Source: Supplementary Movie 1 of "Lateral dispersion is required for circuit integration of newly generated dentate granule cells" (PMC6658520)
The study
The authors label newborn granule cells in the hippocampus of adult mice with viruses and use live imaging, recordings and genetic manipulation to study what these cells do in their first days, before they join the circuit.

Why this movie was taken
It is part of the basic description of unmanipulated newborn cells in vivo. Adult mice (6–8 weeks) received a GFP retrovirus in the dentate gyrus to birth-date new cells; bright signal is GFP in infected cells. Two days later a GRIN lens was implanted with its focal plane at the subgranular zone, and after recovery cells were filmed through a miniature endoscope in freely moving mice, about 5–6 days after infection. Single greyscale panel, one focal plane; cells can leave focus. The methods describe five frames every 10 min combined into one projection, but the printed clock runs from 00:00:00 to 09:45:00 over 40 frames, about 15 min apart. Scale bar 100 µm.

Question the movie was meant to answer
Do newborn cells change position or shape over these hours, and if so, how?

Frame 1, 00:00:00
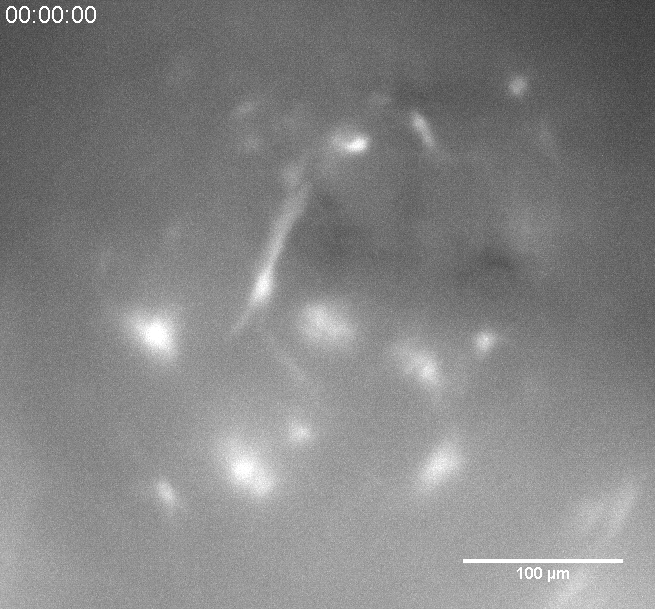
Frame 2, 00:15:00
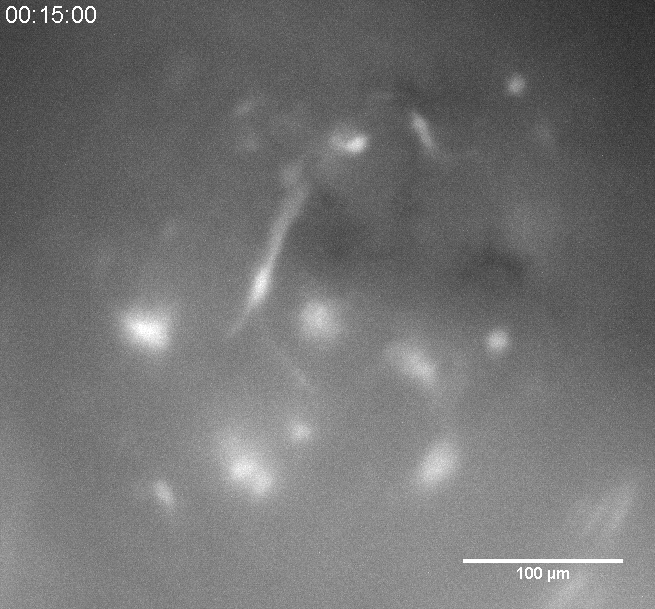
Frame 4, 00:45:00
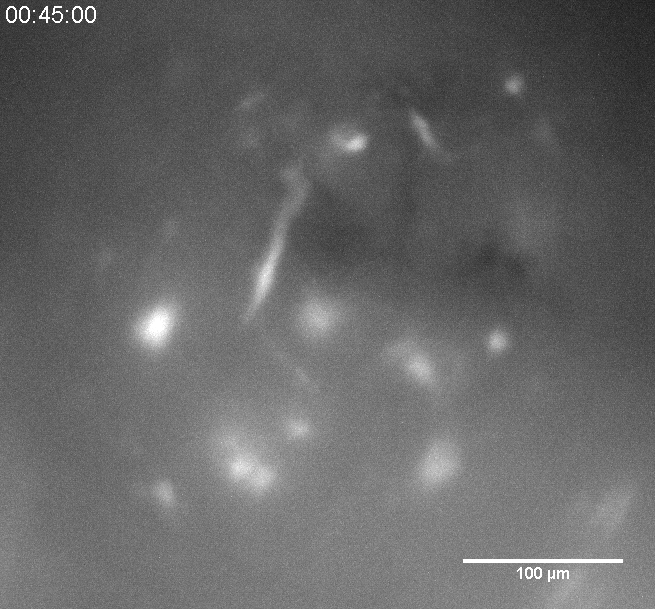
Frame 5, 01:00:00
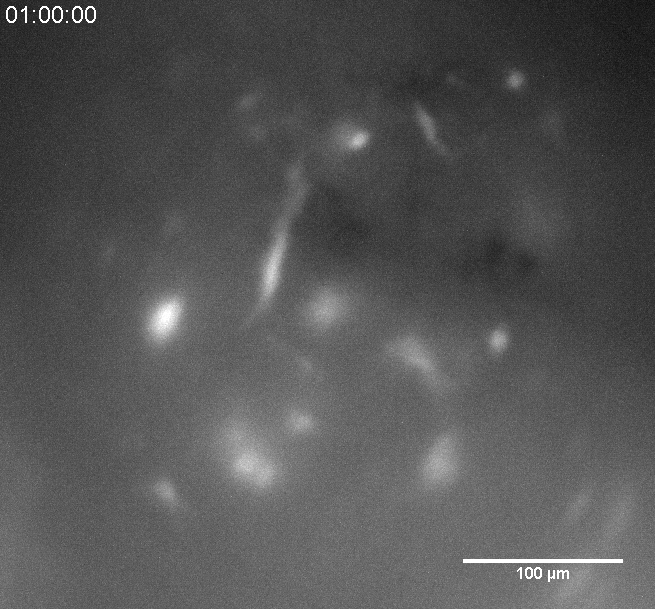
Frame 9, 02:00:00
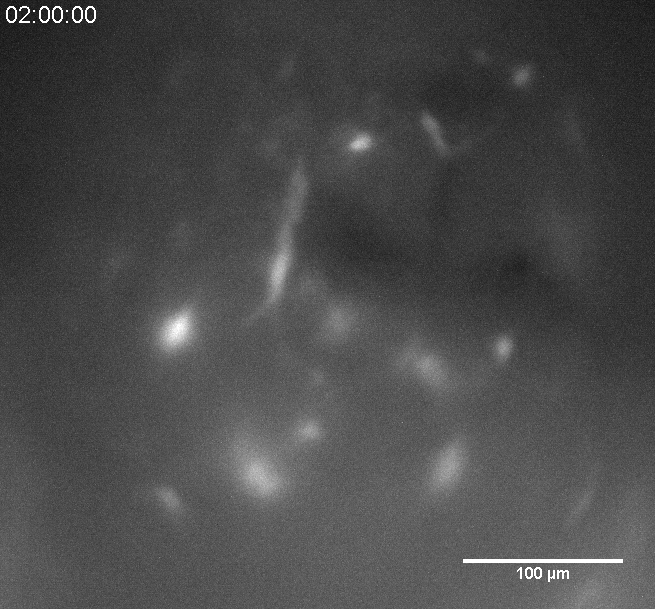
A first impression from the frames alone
A faint thin fibre present from the start lines up with the later fork arm and the surviving tail of the spindle cell. Seen: in the first ~4 frames a very thin faint fibre, by eye a few tens of µm long, runs from near the spindle cell's rear away from the soma, at an angle to the obvious trailing process. Its near part fades while a small spot near its far end stays visible to about 02:15. When the tail fork becomes clear (03:30-04:45), one arm starts about where this fibre began and points along it. From about 06:45 the visible tail seems to follow that side, while the other arm, which matches the original trailing process, is no longer clear. The notes do not mention this fibre. Inference: the cell may have had two rear processes from the start, or a fine axon-like extension continuing well past the apparent tail end. The 'fixed' tail end would then be where a thicker tail meets a thin neurite, and the tail lengths in the summary would be underestimates. Alternatively, the fibre belongs to another cell and the tail adheres to it.

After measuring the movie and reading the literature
Faint fibre near a migrating neuron's forked tail
In one newborn neuron of one movie, a very thin fibre about 45 µm long lies behind the cell from the first frame, and hours later one branch of the cell's forked tail points roughly, within about 10 µm, toward where the fibre was; whether the fibre belongs to that cell could not be settled.

This is one fibre, near one cell, in one movie. Two checks came out against the original reading, so they come first. Extended as a straight line, the fibre does not run into the later fork arm: under all ten registrations tried, the arm of frames 17-20 lies to one side, by 8-16 pixels horizontally. And contact at the start is not shown: along the straight route across the gap, frames 1-4 are no brighter than a mirrored control. A bent route does better (3.2-3.9 against -0.4 to 1.6), but I chose it after seeing the best path, it runs beside the bright soma, and it is only just above background paths (2.08 against a 99th percentile of 1.88).

What is secure is the fibre. It appears in four of four early frames with contrast of 6.4-6.8 grey levels against a background scatter near 0.4, is about 44 µm long and carries a bead near its far end. It dims, partly with the whole picture, but its near part stays above a mirrored control in all of frames 1-12. After that a hazy neighbour covers it.

The fork is also secure: both arms are present in frames 13-24. The right arm leaves the spindle cell's own tail and heads in roughly the fibre's direction, 57° against 49°, the original process being at 128°. The left arm is lost around frames 24-28, and averages suggest that the tail then bends to the right-arm side, though that end is weak and one trace is less clear.

The most likely explanation, at about 45%, is a fine, bent rear process of the spindle cell. Fixed cells of this age have several thin neurites (Supplementary Fig. 2). But a reach of 50 µm or more would be at or beyond the longest processes plotted for horizontal young cells (Supplementary Fig. 3c). That another cell owns the fibre (30%) or that the two merely lie near each other (22%) remains open, because there is one colour and one focal plane. Axon identity and mechanism are untested.

None of the four other movies, viewed in sampled frames, shows the full sequence; one shows a faint extension beyond a cell's thick end. The paper's four figures, supplementary legends and the text read plot displacement, speed and branch number, not a rear fibre or fork. The nearest outside paper opened, PMC5335612, shows one primary dendrite withdrawing while another persists in slice culture. What would be new is the loss of one rear arm during dispersion in vivo, seen once.

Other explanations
1) The fibre belongs to another GFP+ cell and the tail meets, follows or sticks to it: about 30%. For: the bead is at the far end, the gap is at the spindle end, arm and fibre are offset, the hazy neighbour later lies on the line. Against: no cell body is seen joined to the far end either. 
2) Coincidence: an unrelated neurite at another depth, roughly parallel to the arm: about 22%. For: offset of up to several µm, landmark scatter 3.6-5.5 px, one example. Against: similar direction and close end points. 
3) The right arm is the hazy neighbour's process touching the tail: about 3%; the arm is still there as the neighbour moves away (frames 21-28). 
4) Noise or compression: excluded for the fibre (4 of 4 frames). A vessel is unlikely: vessels are dark in Movie 3, the fibre is bright.

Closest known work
PMC6658520 (source, opened): fixed cells of this age with several thin neurites; what is left is the time course in one living cell. PMC5335612 (opened, keyword passages): nearest paper outside the source; postnatal granule cells in slice culture extend and retract processes, one primary dendrite withdraws while another persists, axonal processes extend to the hilus. Same: one branch lost while another stays in young granule cells. Different: 8-28 dpi, in vitro, dendrites, not the rear of a migrating cell. PMC4231986 (opened, one passage; abstract): cortical neurons extend axons while multipolar, then migrate. PMC4844105 (abstract only): leading process and trailing axon in cortical neurons. PMC3434174 (opened by keyword): no relevant passage. Left as new, if real: a rear fork losing one arm during lateral dispersion in vivo, n = 1. The literature search covered open titles and abstracts only.

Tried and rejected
Phase correlation and dark-pattern correlation gave unstable shifts. Fixed-line fibre scores after about frame 12 are the hazy neighbour, not fibre. The first ridge script failed on a library argument, rerun as a check. Straight collinearity was tested and failed, so the first draft's 'same line' claim is withdrawn. Straight gap contact failed against its mirror. Bead drift of about 8 px is within registration and tilt error. Growth, transport and axon identity could not be tested.

